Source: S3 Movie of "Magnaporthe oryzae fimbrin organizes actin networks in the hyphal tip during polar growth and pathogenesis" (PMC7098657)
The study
The authors use super-resolution live-cell imaging (Zeiss LSM880 with Airyscan) to look at how actin is arranged and changes in growing hyphae of M. oryzae. They also study the actin cross-linking protein fimbrin (MoFim1), in growth and in infection of rice.

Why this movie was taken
It is part of the basic description of actin in wild-type vegetative hyphae, before any mutant is examined. It is a short excerpt of a longer recording (S1 Movie) of the tip region of a hypha growing in liquid complete medium. Actin filaments are labelled with Lifeact-GFP (green). There is one panel. The red arrow was added by the authors; the caption says the arrows indicate actin patches. The printed clock (min:s) runs from 01:48 to 02:06 over 10 frames, about 2 s apart. The scale bar printed in the frames is 1 µm (the caption says 2 µm).

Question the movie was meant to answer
How do the labelled actin structures near the hyphal tip, including the arrowed ones, behave over these seconds?

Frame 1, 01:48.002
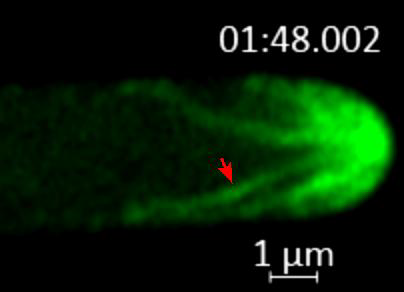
The hypha is a walled tube that grows only at its apex, where it must keep delivering membrane and wall-building enzymes. In filamentous fungi generally, formin-nucleated actin cables serve as tracks along which myosin V carries secretory vesicles to the tip. Vesicles gather there in the Spitzenkörper, which usually has its own actin meshwork, while Arp2/3-built cortical patches drive endocytosis, typically in a subapical collar. Lifeact-GFP binds filamentous actin, so it reports all of these without telling them apart, except by shape and behaviour. Fimbrin, the study's later subject, cross-links such filaments; this wild-type sequence sets the baseline.

The hypha is strongly polarised now. F-actin is densest just beneath the apical dome, where a rounded mass sits on the growth axis, probably the Spitzenkörper-associated actin reported at the tips of this fungus (PMC10803693), though the signal is too saturated to show its internal structure. From this apical zone, cables several micrometres long run back and diverge toward the cortex on both flanks, as expected of tracks converging on a secretion site. Farther back, the cytoplasm holds little labelled actin. The caption calls the arrowed structures patches, but this arrow marks a brighter stretch, about 0.7 µm long, within a continuous cable. Whether it is a patch on the cable or a denser piece of the cable itself must be judged from how it behaves over the next seconds.

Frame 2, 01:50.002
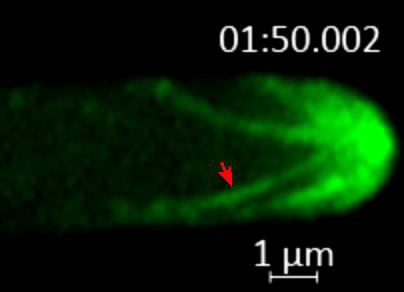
The hypha holds its tip-focused actin organisation while remodelling filaments within it. Both long cables keep their course from the apical zone to the flanks, so these tracks outlast 2 s. In the cable nearer the arrow, the bright stretch of F-actin has grown from about 0.7 to 1 µm, mainly toward the tip, and its peak is slightly dimmer. This could reflect filaments being added or bundled on its apical side, or more of the cable entering the optical section. Its centre has not moved, and no separate patch has left it. The opposite cable now meets a clearer cortical spot at its rear end, possibly a patch or an anchoring site, while a spot behind the arrowed cable has faded.

The dense apical actin sits closer to the dome, and the dome's edge is slightly farther forward, by less than 0.1 µm on the printed bar. That would fit tip growth with the secretory apparatus staying at the front, but one interval cannot separate growth from drift.

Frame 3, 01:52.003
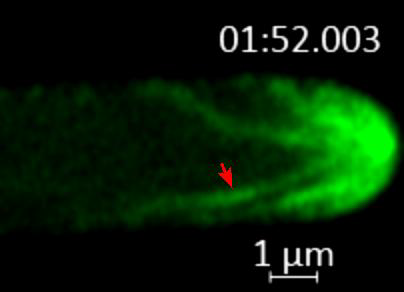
The hypha keeps its cables focused on the apex while the filaments within them rearrange. In the arrowed cable, the bright stretch of F-actin has shortened again at its tip-facing end and its peak is stronger, while the peak itself has stayed within 0.1 µm of its former place, slightly nearer the cortex. It remains a streak, not a discrete patch. Loss of filaments at the apical end, or that end tilting out of the optical section, would shorten it this way. Apical formins, by adding actin at the tip and pushing older filaments back as in budding-yeast cables, should instead carry the whole stretch rearward, and this step does not show that.

On the opposite flank, the cortical spot at the cable's rear has spread into a faint band, which weakens the idea of a stable anchor there. Nearer the dome, the subapical actin has resolved into separate strands, including one reaching the cortex, while a bright focus on the arrow-side flank has blended into its bundle. The dense apical actin stays pressed against the dome, so the secretion site appears to hold its place despite this turnover.

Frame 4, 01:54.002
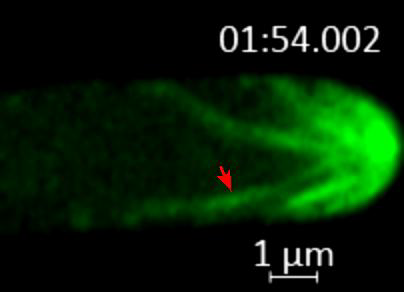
The hypha is gathering filaments into tighter bundles just behind its apex, while the arrowed stretch of cable holds. On the arrow-side flank, a subapical bundle about 1.5 µm long is now brighter and sharper against its surroundings, and the opposite cable is stronger where it enters the apical zone. Cross-linking by proteins such as fimbrin could do this, though filaments rotating into the optical section would look similar. The sharpened bundle's rear end has not moved backward, so uniform rearward flow of all the actin is unlikely.

In the arrowed cable, the F-actin streak keeps its brightness and length, with its peak only about 0.1 µm farther back, which is too little to call a movement. It still does not form a compact patch. Better patch candidates are two faint, rounded cortical spots farther back on the same flank. The apical mass now spreads along the dome, more distinct from the strands behind it, possibly reflecting remodelling at the secretion site.

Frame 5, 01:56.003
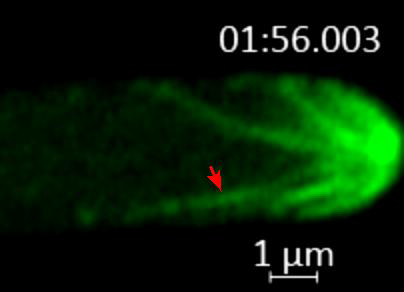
The hypha keeps turning over filaments within a persistent cable layout. On the arrow-side flank, the subapical bundle has separated more clearly from a strand nearer the cortex. Its brightest stretch is shorter because its apical end has dimmed, while its rear end keeps its place, so the bundle is losing or rearranging filaments near the apex rather than flowing backward.

The authors moved their arrow about 0.2 µm back, suggesting they are tracking rearward movement, but the F-actin beneath it is a dimmer streak that has not moved with it. Farther back, a bead on the same cable, faint until now, has become rounder in the same place, and one cortical spot persists, sharper and nearly stationary. Both are plausible endocytic patches, but shape alone cannot establish that.

On the opposite flank, a short strand to the cortex has sharpened while the long cable has dimmed near the apex, so tightening is local. The apical mass is compact again, making its earlier spread look transient.

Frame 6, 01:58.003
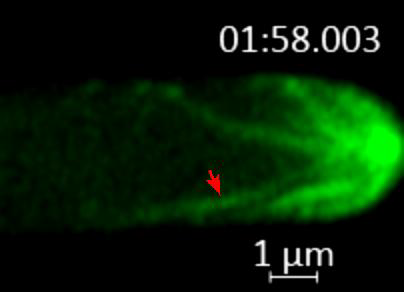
The hypha now begins to carry the arrowed F-actin rearward. The streak under the arrow has shifted about 0.2 µm away from the tip, with both its ends moving back, so this is neither filament loss at its front nor growth at its rear alone. Cable elongation by apical formins pushing older filaments back would do this, as would a piece of cable sliding along the cortex. The streak stays elongated and has dimmed a little, with no discrete patch.

Beside it, the subapical bundle is thicker at its rear and extends 0.1–0.3 µm farther back, and the gap separating it from the strand nearer the cortex has largely closed. Its apical part is no brighter, so lateral merging with that strand, perhaps by cross-linkers, explains this at least as well as new assembly. The bead and cortical spot behind the arrow have both faded within 2 s. They may have been endocytic patches disassembling or moving inward, but leaving the optical section would look the same. On the opposite flank, rounded spots have sharpened at the cortex, one of them where the weakening long cable ends, so they are new patch candidates. The apical mass is steady.

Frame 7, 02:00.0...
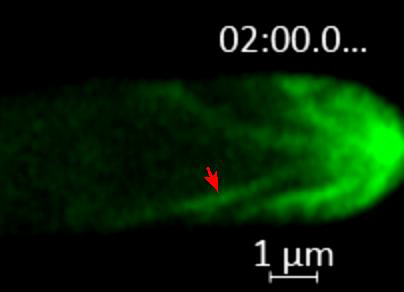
The hypha keeps moving the arrowed F-actin away from the tip while its counterpart on the opposite flank weakens. Under the arrow, the streak has slid back by a further 0.15 µm or so, both ends together, and has become narrower and slightly brighter within a cable about 2 µm long, with a faint fork toward the cortex at its rear. A second step in the same direction fits a stretch of cable being displaced rearward, with filament cross-linking possibly tightening it. It remains about 1 µm long, not a compact patch.

The opposite cable is now faint and broken, and the cortical spots near its rear end have merged into a haze, so those patch candidates lasted only seconds in this plane. Nearer the dome on that flank, a cortical spot has enlarged where a sharpened strand meets it, possibly a patch contacting a cable. The dense apical actin now reaches the image edge, where the dome's outline had already arrived, as expected of slow tip advance.

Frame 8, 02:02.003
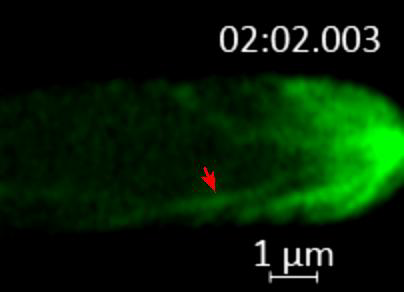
The hypha concentrates F-actin at its apex while its cables lose definition behind it. The dense apical mass is larger and merges with the root of the arrow-side bundle. This could be new filament assembly or cables gathering at the secretion site, but the dome is cut by the image edge, so neither the mass's full size nor tip advance can be measured.

The tightening of the arrowed cable was brief: it is dimmer and more diffuse again, especially toward the apex. The streak under the arrow is shorter, and its peak has moved back about 0.1 µm, as the arrow has, so the slow rearward movement continues without a compact patch. The subapical bundle has thinned toward its rear, with short oblique strands and a spot beside it at the cortex.

On the opposite flank, the strands near the dome have blurred into a haze, but the cortical spot they met persists about 0.1 µm nearer the tip, the most persistent patch candidate there. Both flanks softened slightly together, which fits filament turnover or a small focus shift better than a simple side-to-side tilt.

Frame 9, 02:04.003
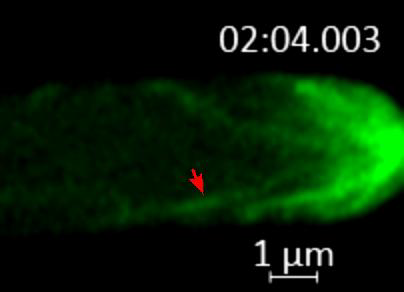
The hypha carries the arrowed F-actin another step rearward while its tracks partly regain definition. Under the arrow, which moved back about 0.25 µm, the streak has shifted by a similar amount, 0.25–0.3 µm. This is the fourth consecutive step away from the tip and one of the largest, and it fits displacement of a cable segment, by formin-driven elongation or by sliding. The streak is still elongated, and it keeps dimming as it goes.

The subapical bundle on the same flank is thinner but traceable about 0.5 µm farther back, to a rounded cortical bead. The bead sits where a cortical spot lay 2 s ago, so the bundle more probably joined that spot than grew to it. On the opposite flank, the long cable is faintly traceable to the cortex again, while its apical half stays weak, so the previous softening was only partly reversed and filament turnover remains as likely a cause as focus. The cortical spot nearer the dome is sharper and about 0.2 µm closer to the tip. It moves forward while the arrowed streak moves back, which argues against simple drift of the whole hypha.

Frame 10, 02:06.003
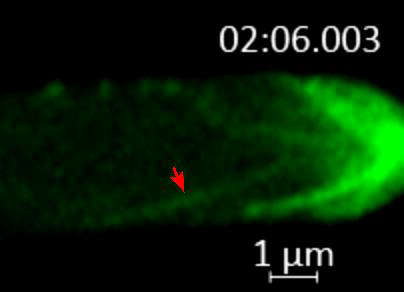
The hypha has now carried the arrowed F-actin about 1 µm back in 10 s, while its cortical actin changes within seconds. The streak beneath the arrow has shifted by a further 0.25–0.3 µm, close to the arrow's 0.35 µm. It is now only a faint thickening, with less than half its starting brightness, on a long, thin cable that can again be followed toward the apical zone. Steady rearward displacement fits a moving piece of cable better than an endocytic patch, which should stay compact. The fading could be filament loss or departure from the optical section.

On the arrow side, the subapical bundle runs straight into the apical mass, and its terminal bead is brighter but has hardly moved, so this cortical site stays put while the streak beside it travels. On the opposite flank, the diffuse cortical band has given way to a row of about four discrete spots, roughly 0.5–1 µm apart. They are the most patch-like structures so far, as expected of endocytic sites, although their joint appearance could also reflect that cortex entering the optical section. Over the 18 s, the apical focus outlasts the structures behind it.

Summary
The hypha grows at its apex, where actin cables are expected to deliver vesicles and cortical patches to recycle membrane. Throughout 01:48–02:06, F-actin was densest beneath the dome, with cables diverging rearward to both flanks. The longer recording of this hypha shows the tip advancing steadily, about 0.03 µm/s in this interval (roughly 0.6 µm in 18 s), so the forward creep of the dome is mainly growth rather than drift.

Within this layout, filaments rearranged every 2 s. The arrowed streak lengthened at 01:50, shortened at 01:52 and stayed nearly in place until 01:56. It then moved rearward at every step to 02:06, fading as it went; bleaching is too slight to explain that loss. The subapical bundle beside it sharpened at 01:54, thickened at its rear at 01:58 and joined a cortical bead at 02:04. The opposite long cable weakened near the apex from 01:56 and was barely traceable by 02:06. Small focus changes may contribute, especially at 02:02. Cortical spots came and went, ending as a row of about four at 02:06. Endocytosis itself was not observed.

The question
Largely answered for the arrowed structure. It is a streak 0.6–1.1 µm long within a cable, almost stationary for 8 s and then displaced about 1 µm away from the tip in 10 s, roughly 0.1 µm/s. Both its ends moved, and the arrow follows it. Because the tip advances meanwhile, the gap to the apex widens by about 1.4 µm. The printed 1 µm bar agrees with the bar in the longer recording; the caption's 2 µm does not. So rearward movement is supported, but of an elongated piece of cable; a compact patch riding on it was not resolved. The clearest patch-like spots are unarrowed, on the opposite cortex at 01:58 and 02:06. In *Aspergillus nidulans*, F-actin stays in a patch about 13 s, mostly static (PMC12422587); sampling at 2 s in one plane cannot establish such lifetimes here.

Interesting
1. The arrowed streak may be the start of a cable release. In the longer recording, this cable breaks from the apical zone at about 02:10–02:12, and the detached piece travels rearward along the cortex at about 0.4 µm/s. *A. nidulans* shows similar fragments, called actin worms, leaving the tip region at about 0.4 µm/s by an unknown mechanism (PMC12422587). Moderately sure of the sequence, unsure that it is the same process. Test with faster imaging, photobleached marks and formin or myosin inhibition.

2. The streak's 0.1 µm/s is slower than cable growth in budding yeast, about 0.3–1 µm/s (PMC4480850). In *A. nidulans*, strongly expressed Lifeact-GFP slowed cable elongation from 0.58 to 0.09 µm/s (PMC4860496), so the label itself might slow cables here. Low confidence, since the released piece moves faster. Test with tropomyosin-GFP or weaker Lifeact expression.

3. Cortical sites behave differently on the two flanks. The spot nearest the dome on the opposite flank moves tipward by about 0.8 µm from 01:50, of which about 0.5 µm matches tip growth, as for a collar advancing with the tip. The arrow-side bundle's apparent rearward extension ends at a cortical site where a spot already lay at 01:48–01:50. Two opposite spots at 01:58 also reappear within 0.1 µm of their places at 02:06. These may be reused endocytic or anchoring sites, or spots re-entering focus. Low confidence. Test by imaging the cortex with fimbrin or Arp2/3 markers and FM4-64.

